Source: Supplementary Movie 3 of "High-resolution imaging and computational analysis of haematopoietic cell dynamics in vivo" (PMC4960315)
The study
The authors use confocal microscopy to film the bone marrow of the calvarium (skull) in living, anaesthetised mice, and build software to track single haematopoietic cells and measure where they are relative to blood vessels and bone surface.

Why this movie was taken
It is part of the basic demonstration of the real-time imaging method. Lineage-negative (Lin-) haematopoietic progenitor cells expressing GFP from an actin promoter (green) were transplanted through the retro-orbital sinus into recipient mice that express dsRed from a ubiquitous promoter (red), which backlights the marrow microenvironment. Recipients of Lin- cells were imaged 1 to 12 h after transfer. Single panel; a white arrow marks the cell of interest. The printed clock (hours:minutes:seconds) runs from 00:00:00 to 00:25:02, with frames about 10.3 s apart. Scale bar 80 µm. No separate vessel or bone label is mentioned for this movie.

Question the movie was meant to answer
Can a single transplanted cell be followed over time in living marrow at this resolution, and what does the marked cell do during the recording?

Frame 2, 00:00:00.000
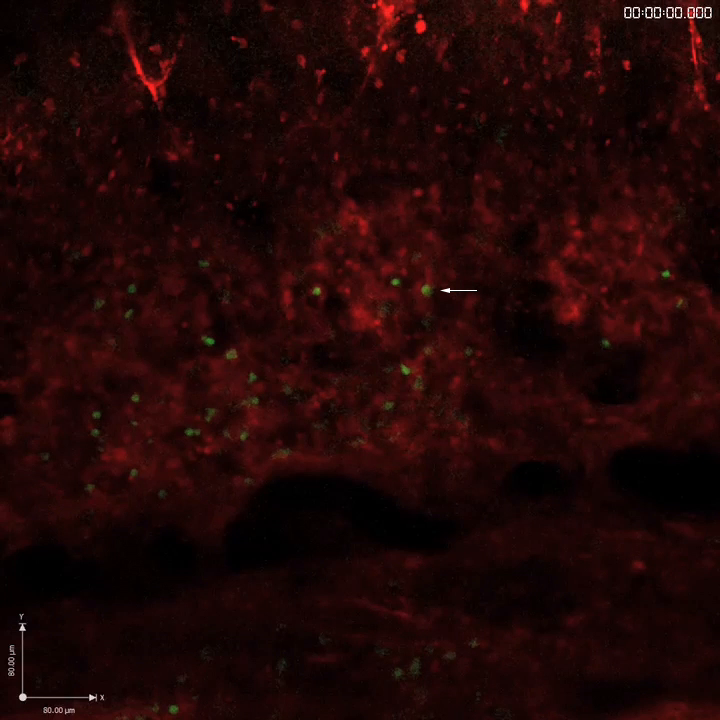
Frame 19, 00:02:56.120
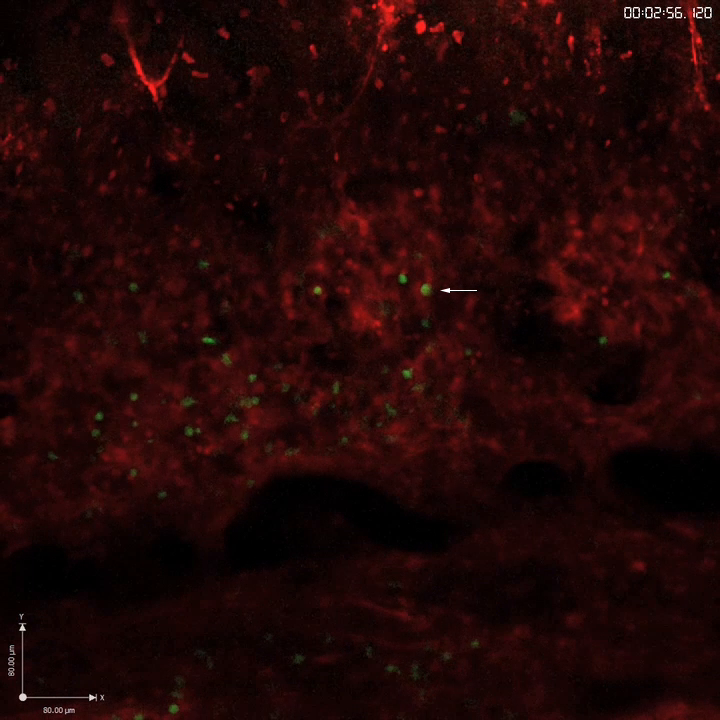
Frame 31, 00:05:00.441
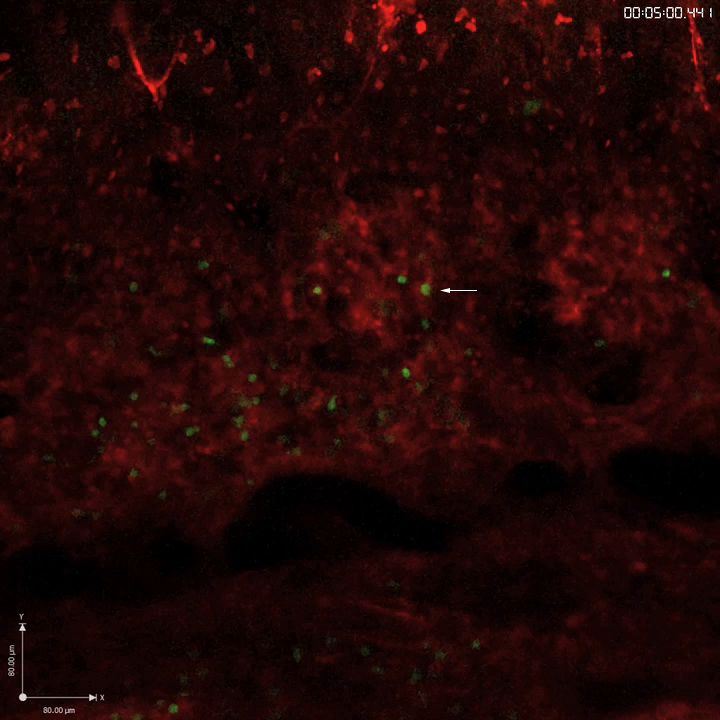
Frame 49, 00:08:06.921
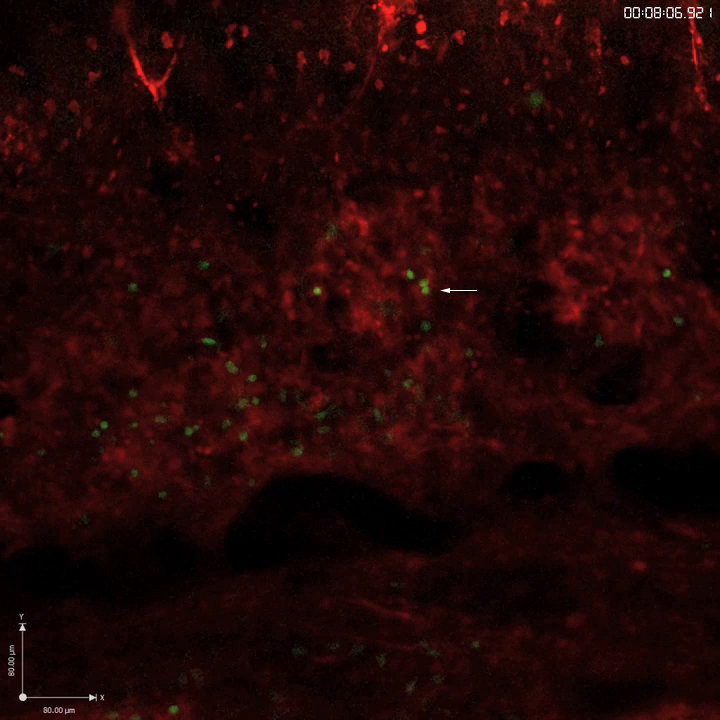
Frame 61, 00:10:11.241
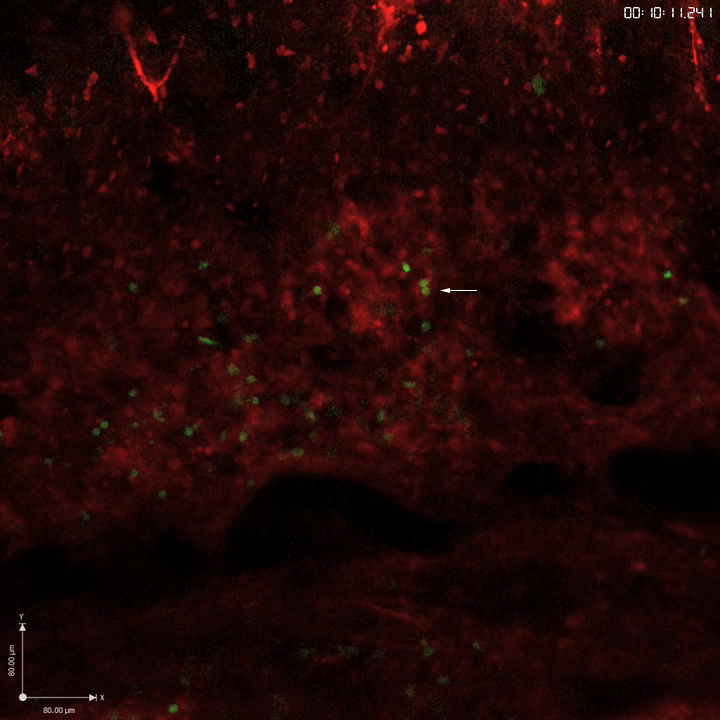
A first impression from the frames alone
More donor cells visit one small site, from more directions, than the notes counted. Seen: besides the three newcomers in the notes, a faint donor cell approaches from the far side between about frames 2 and 43 and fades roughly 30 µm short of the elongated cell. Another comes from deeper marrow between about frames 93 and 113, covers some 40 µm at near 10 µm/min, then stops about 25 µm from the elongated cell and stays there to the end. The second track does not follow the dark space, which weakens the notes' idea of one shared path. A compact donor cell about 90 µm away hardly moves for 25 min, so this is not tissue drift. Inference: the site may be a local chemokine or adhesion hotspot, or a vessel exit. Chance convergence in a crowded field is not excluded.

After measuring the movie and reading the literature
Several transplanted marrow cells visit one spot
In one 25-minute film, five moving transplanted blood-forming cells came within about 30 µm of one anchored transplanted cell; two of the five apparently stopped almost side by side and three kept moving, and whether this exceeds chance in so crowded a field is not settled.

What would prove a hotspot is missing: no vessel or chemokine label, no blockade, and no second movie with enough donor cells (0 of 4 opened). The randomised-track test that could be run is mixed. So only the visits are confirmed.

The movie was published to show one cell dividing. Elsewhere in the field a bright elongated donor cell stays put beside a dark strip. Frame-by-frame enlargements show five other donor cells coming within about 30 µm of it. One crawls in from the left, 42 µm at 9.8 µm/min; a later one from below left, 39 µm at 11.2 µm/min; one from above, one from the right, and one faint cell starts just above. Tissue moves by at most 1.6 pixels, and a compact neighbour barely moves.

Two details of the reader's account change. The left cell probably does not vanish: after a sharp dimming at frames 43-46, a dim object continues and settles near (192,370). The late cell stops about 9 µm from it, and both are seen together at frames 130 and 145. Two of five visitors therefore seem to park together, about 30 µm from the anchored cell; the link across the dim step is inferred. The other three keep moving, and two of these have left leftwards by the end. Distinct cells nearby rise from 2 to about 4 or 5; my automatic figure of 6 counted fragments of the elongated cell twice.

Rotating each track about its start, four visits are rare for a site named beforehand (0 of 400), but such a maximum arises somewhere in the field in about half the shuffles, and other radii are less favourable. Net influx at the exact site is 0-1. A direction test is kinder: the best convergence centre often lies 9-16 pixels away, and reversed tracks show nothing. But P is 0.003-0.041 in one annulus and 0.05-0.22 in a wider one, the strict version rests on six cells, one counted twice, and the site was picked after viewing.

I favour local routes plus chance. Attraction or a vessel exit remain untested. The paper does not report this; its hotspots are distance zones around vessels and bone, and its Fig. 1e panel labelled 25:02 resembles about frame 53 by eye. Motile transplanted progenitors that later stop are known in the same bone; shared lodging is known in zebrafish. What is left is one well-seen instance in one animal, with a fragile excess.

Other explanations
(1) Local attraction or adhesive niche: about 20%. For: forward but not reversed convergence; two objects parked 9 µm apart. Against: site chosen after viewing, six cells in the strict test, 3 of 5 visitors do not stop, no label or blockade.
(2) Vessel entry or exit: about 10%. For: dark strip beside the anchored cell. Against: no vessel label, several approach directions; crawling speeds of 6-11 µm/min speak against transport by flow but not against crawling at a vessel wall.
(3) Focus change or mistaken identity creates the whole pattern: about 5%. Against: four continuous paths of about 30-40 µm. It may still affect the faint cells and the dim step at f44-50.
(4) Tissue drift: excluded.
(5) Daughters of a local division: not supported for the four cells whose inward paths are seen.

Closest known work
Nearest opened: PMC4649139 (passages): transplanted human and mouse stem/progenitor cells in mouse calvarium stay motile, and lodgement is defined as where stem cells stop; same setting and behaviour, but 16 h to 6 days after transfer, and no successive visits to one point in the passages read. PMC9391045 (passages): zebrafish kidney marrow HSPC sharing a niche with two putative HSPCs; shared lodging, other organ and method. PMC5343427 (passages): clusters and migrating cells after lethal irradiation in mouse calvarium, growing over days. Seen in search only: PMC9346000, PMC5669471, PMC6446728. Source PMC4960315, opened in passages. Left as new: one instance of five donor cells visiting one small calvarial site within 25 min, at 10 s resolution, with an unproven excess over chance.

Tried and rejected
Visit counts at three radii and two thresholds: not exceptional field-wide. Net influx at the exact site 0 (30/40 px) and 1 (36/45 px), P 1.0; a nearby point (186,356) reaches 5, P 0.04, but a nearby point at 30/40 px gives P 0.20. Track ends at the site: rotation P 0.28-0.31, 0.10-0.11 and 0.003-0.007 at the three radii, for this site alone. Occupancy rise to 6: withdrawn, fragments counted twice. 'Late cell is the dim cell brightening': rejected, both seen together. 'Left cell vanishes': unlikely, dim continuation. Pure crossroads: somewhat disfavoured by the reversed-track result.

